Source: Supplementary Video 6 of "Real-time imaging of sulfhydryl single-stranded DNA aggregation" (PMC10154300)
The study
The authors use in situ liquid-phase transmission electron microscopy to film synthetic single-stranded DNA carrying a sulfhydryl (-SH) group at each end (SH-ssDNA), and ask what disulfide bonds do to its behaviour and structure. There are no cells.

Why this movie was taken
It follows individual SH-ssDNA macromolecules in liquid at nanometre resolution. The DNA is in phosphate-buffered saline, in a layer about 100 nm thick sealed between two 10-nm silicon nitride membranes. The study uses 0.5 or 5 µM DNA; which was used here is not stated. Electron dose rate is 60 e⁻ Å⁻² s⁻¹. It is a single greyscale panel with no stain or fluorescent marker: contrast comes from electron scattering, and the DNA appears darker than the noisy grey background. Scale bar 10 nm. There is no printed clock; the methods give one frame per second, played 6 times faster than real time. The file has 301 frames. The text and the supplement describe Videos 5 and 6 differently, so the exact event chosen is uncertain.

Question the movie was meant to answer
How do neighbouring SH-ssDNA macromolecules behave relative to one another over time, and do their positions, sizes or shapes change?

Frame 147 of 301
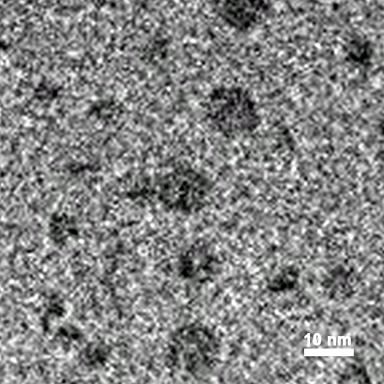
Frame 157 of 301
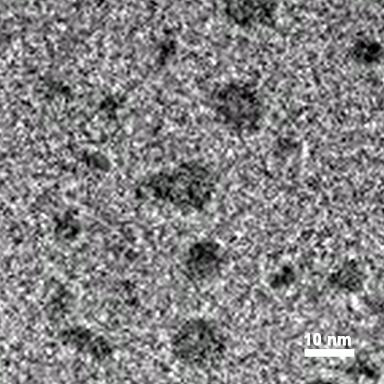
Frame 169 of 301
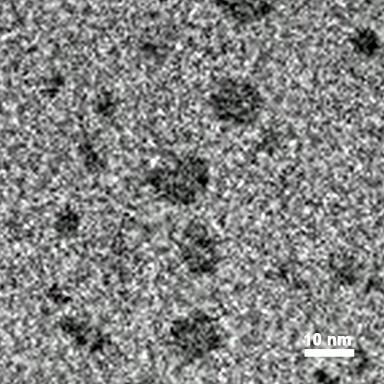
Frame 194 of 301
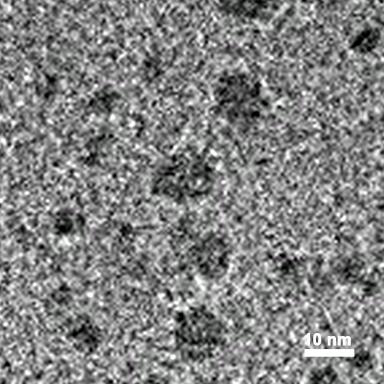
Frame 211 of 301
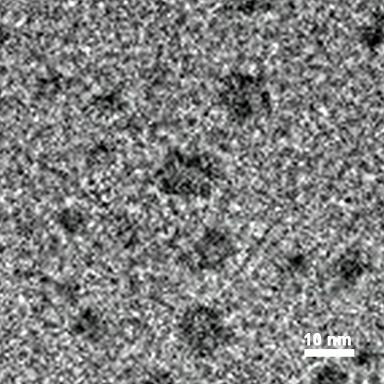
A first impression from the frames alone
Rounding is very slow and stepwise, with a stall at a tapered shape. Seen: the central wedge shortens from about 17 to 13 nm by about 160 s, keeps its taper for roughly 10-15 s, then fills in to an oval by frame 181. The lower-left pair takes about 90 s from beaded pair to round. Established: a simple nanometre-scale liquid drop in water should round far faster than one frame. Inference: the shape is held by discrete restraints that give way one at a time, such as membrane contacts or crosslinks, or by a gel-like interior or very viscous interfacial liquid. Surface tension alone does not explain the stall.

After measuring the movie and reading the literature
Merging DNA clumps round up slowly
When small clumps of sticky-ended DNA merge under the electron microscope they take tens of frames to become round; one of two measured mergers showed a sudden shortening, the other shrank smoothly, and what sets the pace was not tested.

The cause of the slow rounding cannot be tested here: there is no dose series, surface series or reducing agent, and the clock is uncertain. Fig. 4d's printed seconds match frame number divided by five by eye, while the Methods give one frame per second. The reported 10-15 s stall could be 2-3 s.

What is seen is slow rounding in two of two mergers measured. In the centre a small particle touches a large one near frame 140; the pair becomes a wedge, then an oval by about frame 180, and is nearly round after 246. At lower left a beaded pair 13.4 nm long shrinks to about 7.5 nm over roughly 90 frames. Round neighbours in the central comparison stayed near 10 nm with 0.45 nm scatter, so drift or focus does not explain it.

An abrupt step appears in one of two. The central edge length holds at 16.5-17 nm, drops to 12.5 nm near frame 161, holds, then creeps down; this beats one exponential by more than control noise gives. I tested whether a smoothly fading or sliding tail would fake this. It produced single drops of about 4 nm routinely, but reached the observed score in only 1 of 30 simulations, so I cannot dismiss the step as thresholding. Against it, the drop's frame depends on threshold and gap, a faint tip speck holds the length up, and the tail's summed darkness falls gradually, with a ramp fitting at least as well as three steps. A pure exponential fits that darkness slightly worse. The lower-left pair needs no step (ratio 1.05, p 0.44), so stepwise rounding is not general even in this movie.

A sudden shortening could mean a restraint failing, but equally a tip fragment detaching or leaving focus. Slow rounding does argue against a low-viscosity drop (inference from established physics), without separating gel, viscous interface, window contact or beam crosslinks.

The paper shows this event. Fig. 4f plots the fall from about 17-18 to 12-13 nm with a visible break, under a straight-line fit; Supplementary Fig. 2 plots eight more pairs. The text gives the wedge, a 20 s rearrangement and a viscous near-surface layer. Figs 3 and 5 do not show it. Video 5 has one more slow merger, too noisy for step testing. Exponential DNA-droplet fusion and crosslink-arrested fusion are published at larger scale.

I judge slow rounding real and already in the source; the sequential-restraint model is unproven.

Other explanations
1. A restraint (window contact or crosslink) failing abruptly. For: step score above control noise and above 29 of 30 smooth synthetics; intermittent trapping of nanorods on nitride is known. Against: 1 of 2 mergers, edge metric only; darkness shows no preferred step; lower-left pair smooth; no cause tested. About 20%.
2. The tip fragment detached, left focus or was beam-damaged instead of being drawn in; this too would give a sudden shortening. For: tip speck sits apart from the lobe at frames 155-163 and fades in place; area falls from 101-106 to about 85-91 nm2. Against: core darkness rises 49.5 to 61 units; blank boxes drift, so mass balance is not clean. About 25%.
3. Surface tension in a low-viscosity drop: excluded by timescale on either clock (inference). High viscosity with smooth decay fits the lower-left pair and is part of the best explanation. About 5% for anything else.

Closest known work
Nearest: PMC10154300 (source, opened): same event, plotted length with the break visible, wedge, slow rearrangement. Left as new: only the observation that a step fits the central edge length better than one exponential, and that the lower-left pair does not need one.
PMC10044877 (opened, passages): DNA-droplet fusion, aspect ratio fitted by 1 + A exp(-t/tau), slower with longer sticky ends; micrometre scale.
PMC13183982 (opened, passages): UV crosslinks in ssDNA/polylysine condensates arrest fusion; micrometre droplets, light, no stepwise release seen in passages read.
PMC11788481 (opened, passages): simulated slow sticker exchange arrests merging.
PMC13235647 (opened, passages): gold nanorods trapped intermittently on nitride in LP-TEM; highest mobility in PBS; diffusion, not shape relaxation.
PMC7387529 (search only, not opened): spheroid fusion beyond liquid drops.

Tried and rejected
Half-maximum edges: broke at pale gaps and the neck. Per-object centroid tracking: replaced by whole-field drift correction. Fixed-line profile of the lower-left pair: object drifted off the line; replaced by object-following segmentation. Early segmentation sometimes swallowed a neighbour. Whole-assembly darkness is not a clean mass balance. No near-duplicate frames. First merger (upper particle into core) was too noisy for step testing. The idea that thresholding alone makes the step was simulated and only weakly supported: 4-nm drops appear, but the full step score is reached in 1 of 30. Figure clock matched by eye only.

